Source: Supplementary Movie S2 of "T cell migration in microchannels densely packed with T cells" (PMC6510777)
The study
The authors fill PDMS microchannels (4 µm high, about 1.5 mm long, 15 to 80 µm wide, coated with ICAM-1) with activated mouse DO11.10 T cells at high density, as a model of crowded lymphoid organs, and measure how channel width and media tonicity affect T cell motility.

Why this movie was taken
It is the representative example for a 60 µm wide channel in normal medium; a companion movie shows a 15 µm channel. Cells carry the dye Vybrant DiI (greyscale), which labels them unevenly and gives a speckle pattern, so dark areas are not necessarily empty. Red arrows are local velocity vectors computed from the images by particle image velocimetry (PIV); they are not a stain. Single panel, widefield fluorescence. By the scale bar, the frame height is about the channel width, with the channel axis horizontal; the walls are not marked. Images are 15 s apart; the printed clock (mm:ss) runs from 00:00 to 04:45. Scale bar 15 µm.

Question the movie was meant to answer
How do densely packed T cells move in a channel of this width, in what directions and with what local pattern?

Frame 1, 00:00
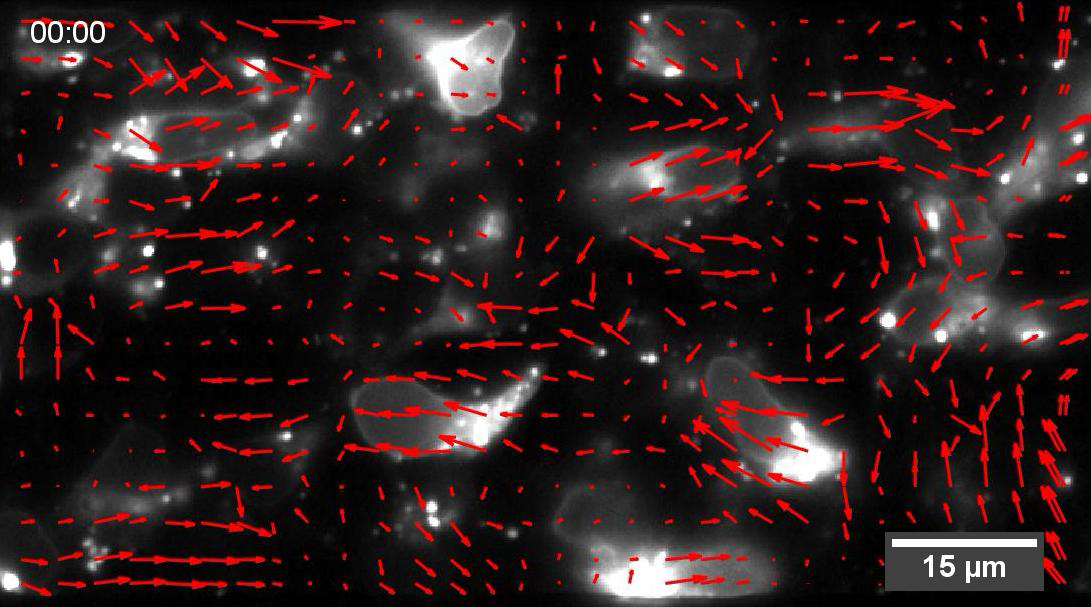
Activated T cells packed into this channel crawl in a confined sheet, squeezed between floor and ceiling only 4 µm apart. In T cells generally, LFA-1 grips ICAM-1 while actin polymerization pushes the front forward and myosin II contracts the rear, drawn out as a uropod. Each cell steers itself but must push past or follow its neighbours. A channel about 60 µm wide holds several cells abreast, so the question is whether they align into a common flow or break into smaller, differently directed groups.

The cells are already polarized and moving, without one shared direction. In the lower half, two well-labelled cells each have a broad, dim, rounded front and a tapered rear packed with DiI, probably in membrane vesicles gathered at the uropod. Their PIV vectors point from rear to front, both mainly along the channel in the same direction. Most of the upper half, and cells beside the lower wall, move the opposite way, so counter-directed streams run side by side. Between them the vectors are short or turn across the channel, suggesting cells shearing past or deflecting one another. One bright, angular cell near the upper wall barely moves. Vectors over dark areas may reflect faintly labelled cells, but are less certain there.

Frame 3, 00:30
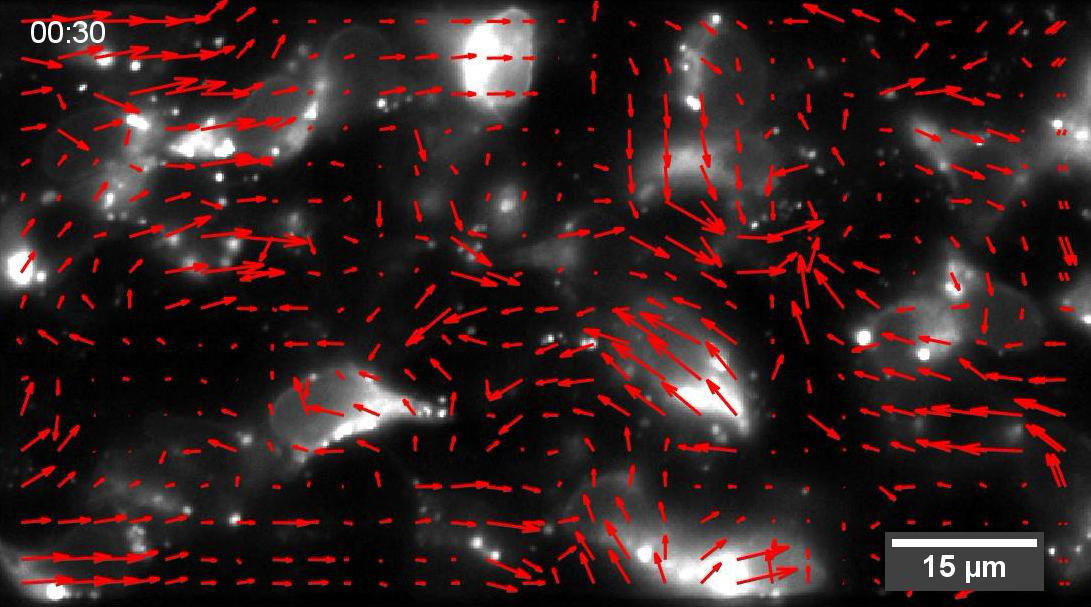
The cells keep crawling in small, oppositely directed streams rather than merging into one flow, and speed differs sharply between neighbours. The two polarized cells in the lower half each advance roughly 9-11 µm in 30 s, about 20 µm/min, while T cells in lymph nodes average just over 10 µm/min (PMC4865483). Their DiI-rich rears keep pace with the fronts, consistent with rear contraction matching front protrusion. One veers slightly toward the lower wall while the other heads obliquely to mid-channel, so even cells in one stream steer separately. Just below them, a cell along the lower wall slides about 6 µm the opposite way.

In the upper half, two cells lie stacked across the channel. The one nearer the wall lengthens toward the midline, its DiI drawn into a strip along one side, while the one beneath it gains little ground. Vectors over them point toward the midline, then bend along the axis; probably these cells are being deflected through gaps between neighbours. The bright angular cell, nearly stalled before, pulls in its lobes, becomes compact and creeps 2-3 µm forward with the upper stream, perhaps crawling weakly or being pushed.

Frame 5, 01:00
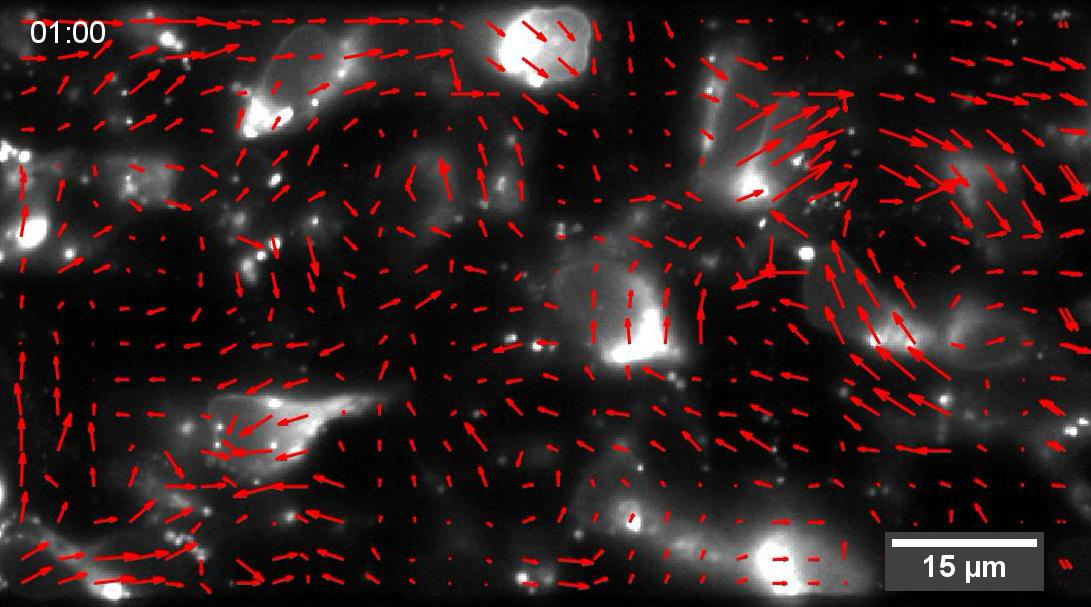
The opposing streams persist, but individual cells keep changing course, so local direction lasts only tens of seconds. The fast mid-channel cell moves its DiI-rich rear about another 9 µm, still near 20 µm/min, and its vectors swing from oblique to nearly straight across the channel. Its neighbour in the lower half slows, the front gaining about 7 µm while the tail stretches, so rear retraction probably lags protrusion. Behind the mid-channel cell, another cell pushes a broad, dim lobe obliquely toward the upper half, against the flow there.

The deflection toward the midline was brief: in the lower of the two stacked cells, motion turns along the axis and then toward the upper wall, as its diffuse DiI gathers into a compact spot at the rear, probably a tightening uropod. Closer to that wall, one long cell draws in its rear, and the formerly stalled cell rounds further and speeds up to about 9 µm/min. Crowding seems to redirect these cells without locking them in place.

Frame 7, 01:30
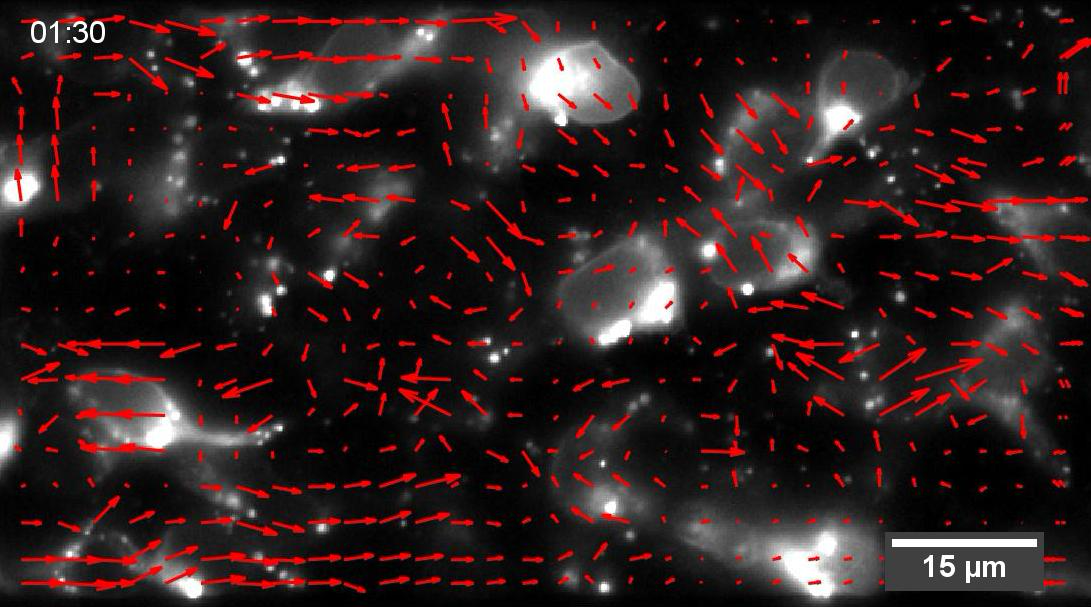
Neighbouring T cells keep changing speed independently, so the pattern is one of small streams breaking and re-forming. The fast mid-channel cell has nearly stopped: its rear creeps only a few micrometres, the body rounds up, and its DiI-rich rear splits into two patches, probably because its path is blocked. Both patches stay on the trailing side and the dim body still faces the old heading, so polarity seems to survive the stop. The cell behind it keeps crawling obliquely, about 12 µm in 30 s, and draws alongside.

In the lower half, the tailed cell is now the fast one: its front and tail tip both advance about 12-13 µm (about 25 µm/min). The cell stays about 20 µm long, but its DiI draws into a compact rear and the tail thins to a trailing strand, as if the body contracts forward while the tip still drags on its adhesions. Below it, a cell along the wall slides about 8 µm the opposite way, so the shear persists.

The formerly stalled cell now has a dim, smooth front ahead of its DiI, favouring active crawling over passive pushing. Of the two stacked cells, one darts about 11 µm toward the upper wall while the other stays behind.

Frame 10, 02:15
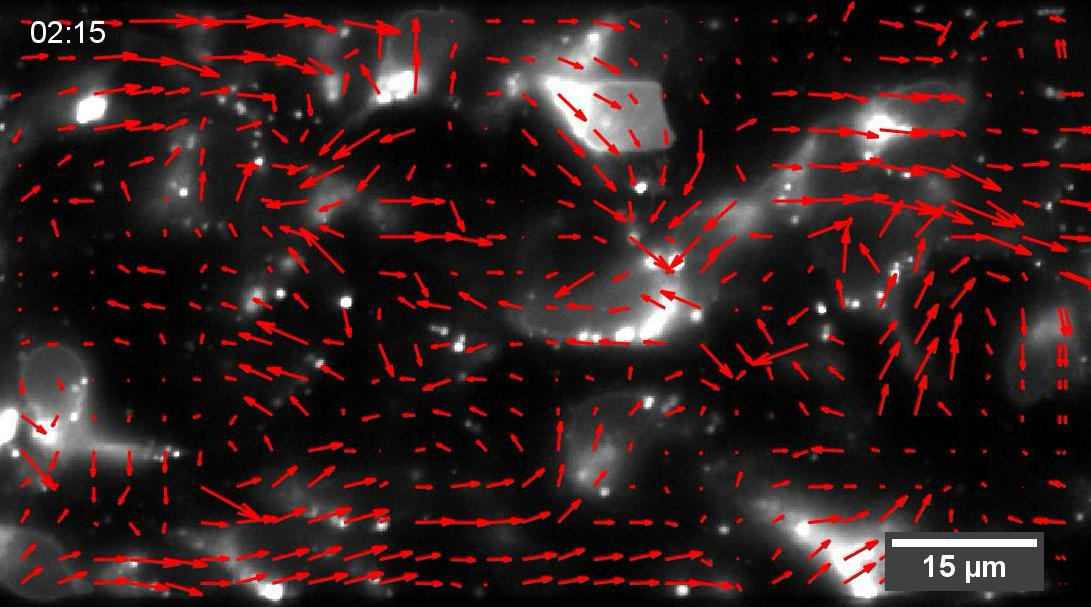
Cells in the upper half mainly turn rather than stop, steering around close-packed neighbours. A bright cell first moves about 6 µm toward the upper wall, then swings into the stream along it, covering another 6 µm in the final 15 s. Ahead of it, the long cell shortens as its DiI-rich rear advances about 11 µm and its motion turns wallward. The formerly stalled cell gains only 3-4 µm and its front becomes square, probably flattened against dimly labelled neighbours.

The stopped mid-channel cell protrudes again: a dim lobe spreads about 5 µm along the channel, opposite to the upper stream, while DiI lines its side and rear. Beside it, what looks like one stretched, oblique cell is probably two whose DiI-rich rears line up. The nearer one steers down its side toward the lower wall, and the farther one leaves with the upper stream. PIV vectors converge where the nearer one touches the mid-channel cell, suggesting deformation or overlap, though tracking across touching cells is uncertain.

In the lower half, the tailed cell's tail tip follows by about 11 µm, but its front slows beside another bright cell and the body rounds up, angled to its trailing strand. The opposite stream along the lower wall continues.

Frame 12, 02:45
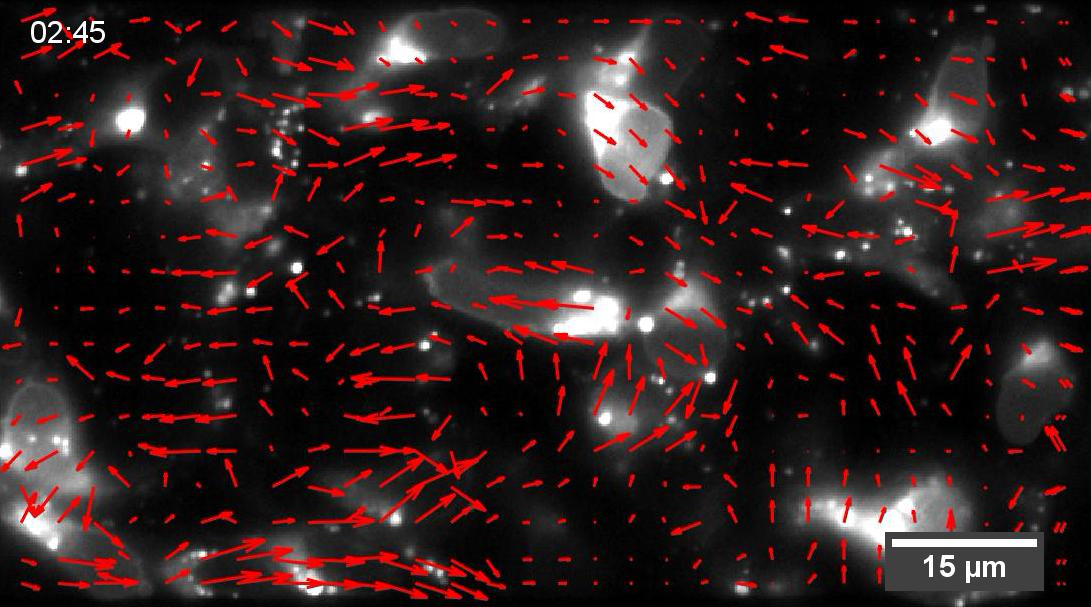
The mid-channel cell resumes crawling along the channel, opposite to the upper stream. Its dim front reaches about 9 µm ahead while the DiI along its side gathers into a compact rear that follows by about 7 µm, consistent with protrusion and rear contraction working together again. Its rear is still on the side that trailed before the stop, so the cell has probably re-aimed its front rather than rebuilt its polarity. The oblique neighbour shortens and slips across the channel behind it, ending with a rounded, dim front toward the lower wall. The converging vectors at their contact therefore marked two cells passing, not a lasting jam.

In the upper half, the formerly stalled cell loses its square front and bulges toward the midline, moving about 3-4 µm; probably space opened there. One cell by the upper wall turns parallel to it, while another farther along swings its front wallward.

In the lower half, the tailed cell retracts most of its strand as a neighbour extends along the lower wall the opposite way. Short-range exchanges thus keep redirecting motion without producing channel-wide flow.

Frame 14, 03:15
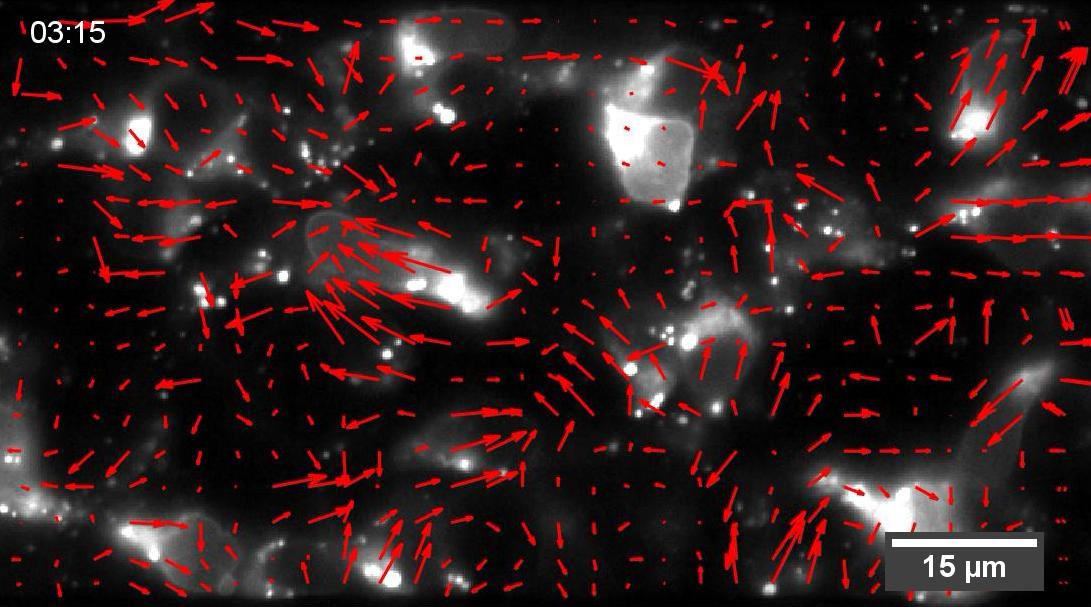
The mid-channel cell is now one of the fastest here: its front advances about 12 µm and its DiI-rich rear about 14 µm in 30 s (25-29 µm/min), so protrusion and rear contraction are nearly matched and the body shortens slightly. It veers slightly toward the upper wall while staying opposed to the stream there. Behind it, the oblique neighbour rounds up, DiI forming an arc along one edge, and its vectors turn from lower-wall-directed to upper-wall-directed, probably as its polarity loosens.

In the upper half, the formerly stalled cell gains only 2-3 µm, stops and becomes straight-edged again, so the space it entered was probably small. Farther along, one cell turns to the upper wall as another slips beneath it along the channel.

In the lower half, the neighbour that passed the tailed cell pulls its rear forward along the wall. Another cell thins as its front extends several micrometres toward a bright cell while its rear lags, probably squeezing through a gap. Fast and blocked cells still coexist within tens of micrometres.

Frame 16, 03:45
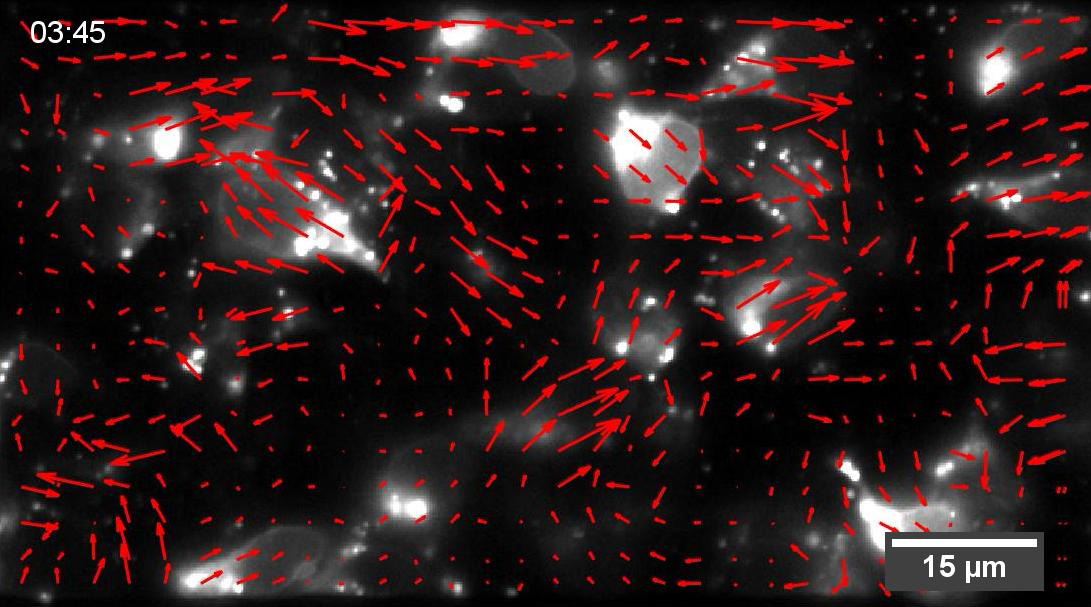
The T cells keep trading places, and the oblique mid-channel neighbour repolarizes. Its DiI arc is still present at 03:30, then gathers into a compact rear as the cell sets off about 6 µm obliquely in the direction of the upper stream, supporting the earlier guess that its polarity had loosened. The cell it once touched keeps going the other way, its rear advancing about 12 µm. Its dim front gains only about 10 µm and broadens where opposing vectors meet near the upper stream, probably resisted by a neighbour.

By the upper wall, a faint cell slips about 11 µm past the formerly stalled cell, which rounds up again but barely travels.

In the lower half, one cell leaves the wall, moving about 7 µm toward the midline, while the cell behind advances about 8 µm along the wall, probably into vacated space. The thinned cell's lagging tail retracts about 10 µm and its body becomes compact, beside a bright neighbour that stays nearly still.

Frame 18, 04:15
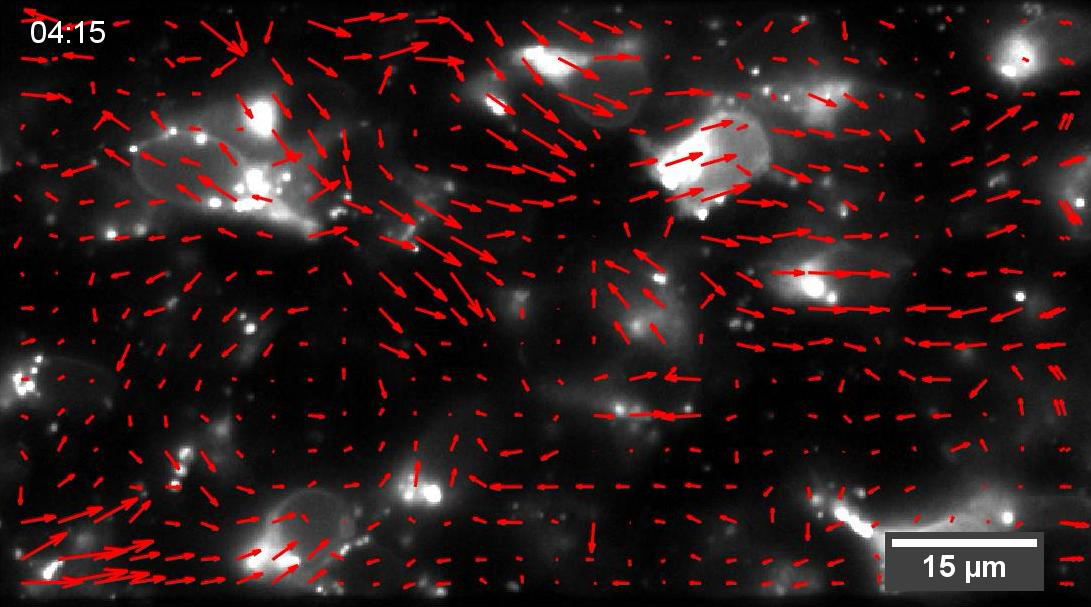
The formerly stalled cell finally breaks away, again crawling rather than drifting. A rounded, dim lobe bulges ahead in the direction of the upper stream by 04:00. The whole front then rounds out, about 7 µm beyond its 03:45 position, while DiI gathers into a compact rear that follows by about 6 µm. The DiI never left its trailing side, so the cell has probably kept its polarity through the stall and only re-aimed its front. A faint cell ahead of it has moved on and turned away from the wall, which probably freed space. Behind, another cell leaves the wall obliquely, advancing about 9 µm toward the midline.

The meeting of opposing streams resolves by sliding past: the mid-channel cell's front and tail advance 6-9 µm, while a bright-reared cell moves about 10 µm the other way beside it. Partial overlap is possible, since widefield cannot separate depths. The oblique neighbour briefly rounds up, then turns along the channel with the upper stream.

By the lower wall, the cell that left it nearly stops; the follower's rear gains about 7 µm but its body shortens and turns off the wall, probably queuing behind it.

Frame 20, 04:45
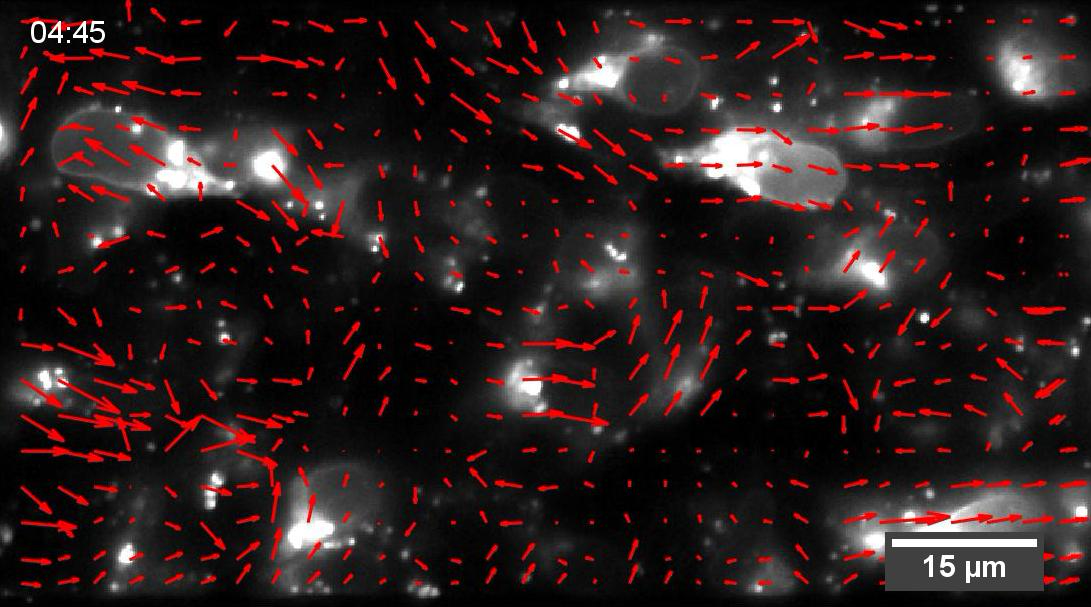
The fastest burst now comes from a cell that was nearly stopped. The cell that left the lower wall runs first toward the midline, then mainly along the channel in the upper stream's direction, its DiI-rich rear covering about 16 µm in 30 s (over 30 µm/min). A dim neighbour ahead shifts several micrometres across the channel toward the upper wall, perhaps pushed aside or making its own turn. The queued follower advances about 5 µm and extends its dim front into the vacated space, supporting the queuing idea. Farther along the lower wall, the bright cell that had hardly moved stretches along the wall the same way.

The formerly stalled cell stays polarized: its front gains 7-8 µm and its DiI mass about 5 µm, leaving a tapered tail, so de-adhesion probably lags. The mid-channel cell still travels the other way, about 8 µm, while its bright neighbour turns toward the midline and nearly stops.

In the final frames, roughly seven in ten legible vectors point with the upper stream, including many in mid-channel, where the opposite direction first prevailed. The balance has tipped, but cells still oppose and cross it, so this is not one uniform flow.

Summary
Activated T cells in this 4 µm high channel crawl as individually polarized cells, with dim, smooth fronts and DiI-rich rears that probably mark uropods. Probably, actin pushes the front and myosin II retracts the rear on ICAM-1, though neither is imaged. From 00:00, opposing streams run side by side: most upper-half cells go one way, two bright cells below them go the other, and cells at the lower wall match the upper stream. A mid-channel cell stops by about 01:15, spreads its front again by 02:15 and leaves along the channel by 02:45, reaching 25-29 µm/min by 03:15. It slips past oncoming cells around 04:15. A bright cell near the upper wall alternates: it crawls at about 10 µm/min around 01:00, stalls or creeps from 01:30, and breaks away from about 04:00. Near the lower wall, a paused cell bursts to over 30 µm/min by 04:45 and the cell behind it extends into the vacated space. Crowding probably redirects and delays cells, but it does not jam them.

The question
In this channel, the cells move both ways along the axis in small, adjacent streams, with frequent turns: about half of the legible vectors lie near the axis, a quarter are oblique and a fifth point across it. Fast cells lie within tens of micrometres of stalled ones. Both walls carry mostly one direction throughout (about 80-90% of vectors near the upper wall, 65-87% near the lower). The opposite stream holds the lower middle at first, then fades: there, vectors matching the wall streams rise from about 20% in the first minute to about 60% in the last. The field thus has a modest net bias, about two thirds of vectors, rather than one uniform flow. The mid-channel cell carries its opposite heading from the lower half at 00:00 into the upper half by 04:45. In the companion 15 µm movie, nearly 80% of trackable patches move one way, against about half here with a third opposed. One field per width, under five minutes here, cannot prove that width is the cause, and PIV is less certain over dim or touching cells.

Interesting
1. Pauses need not reset polarity. In the mid-channel cell, DiI splits at 01:30, lines the side by 02:15 and regathers by 02:45, yet stays on the trailing side; the cell leaves less than 30° off its old heading. The upper cell's DiI also stays behind it. By contrast, the oblique neighbour's front swings from the lower wall to the upper stream (02:45 to 03:45). Perhaps contact merely holds some fronts but turns others. Moderately sure; DiI marks membrane, not polarity proteins. Test: image F-actin and myosin IIA reporters, with and without ROCK inhibition.

2. Some rears lag as thin strands (01:00 to 02:45), then retract, yet the tailed cell runs at about 25 µm/min while trailing one (01:30). A lagging strand therefore need not slow a cell at once. In other T cells, myosin inhibition impairs uropod detachment (PMC4136924), but neighbours could also pinch the tail. Moderately sure of the lag, unsure of the cause. Test: vary ICAM-1 density or partly block LFA-1, and compare isolated with crowded cells.

3. Pauses may end when space opens: the upper cell escapes after a neighbour moves on and turns away (by 04:15), and the lower-wall follower extends into vacated space (04:45). Speculative: there are only a few events, unlabelled cells could fill apparent gaps, and confined T cells also pause spontaneously with calcium signals, even without cell contacts (PMC5747518). Test: label every cell uniformly, add a calcium reporter, then ask whether gaps or calcium falls precede restarts at several densities.

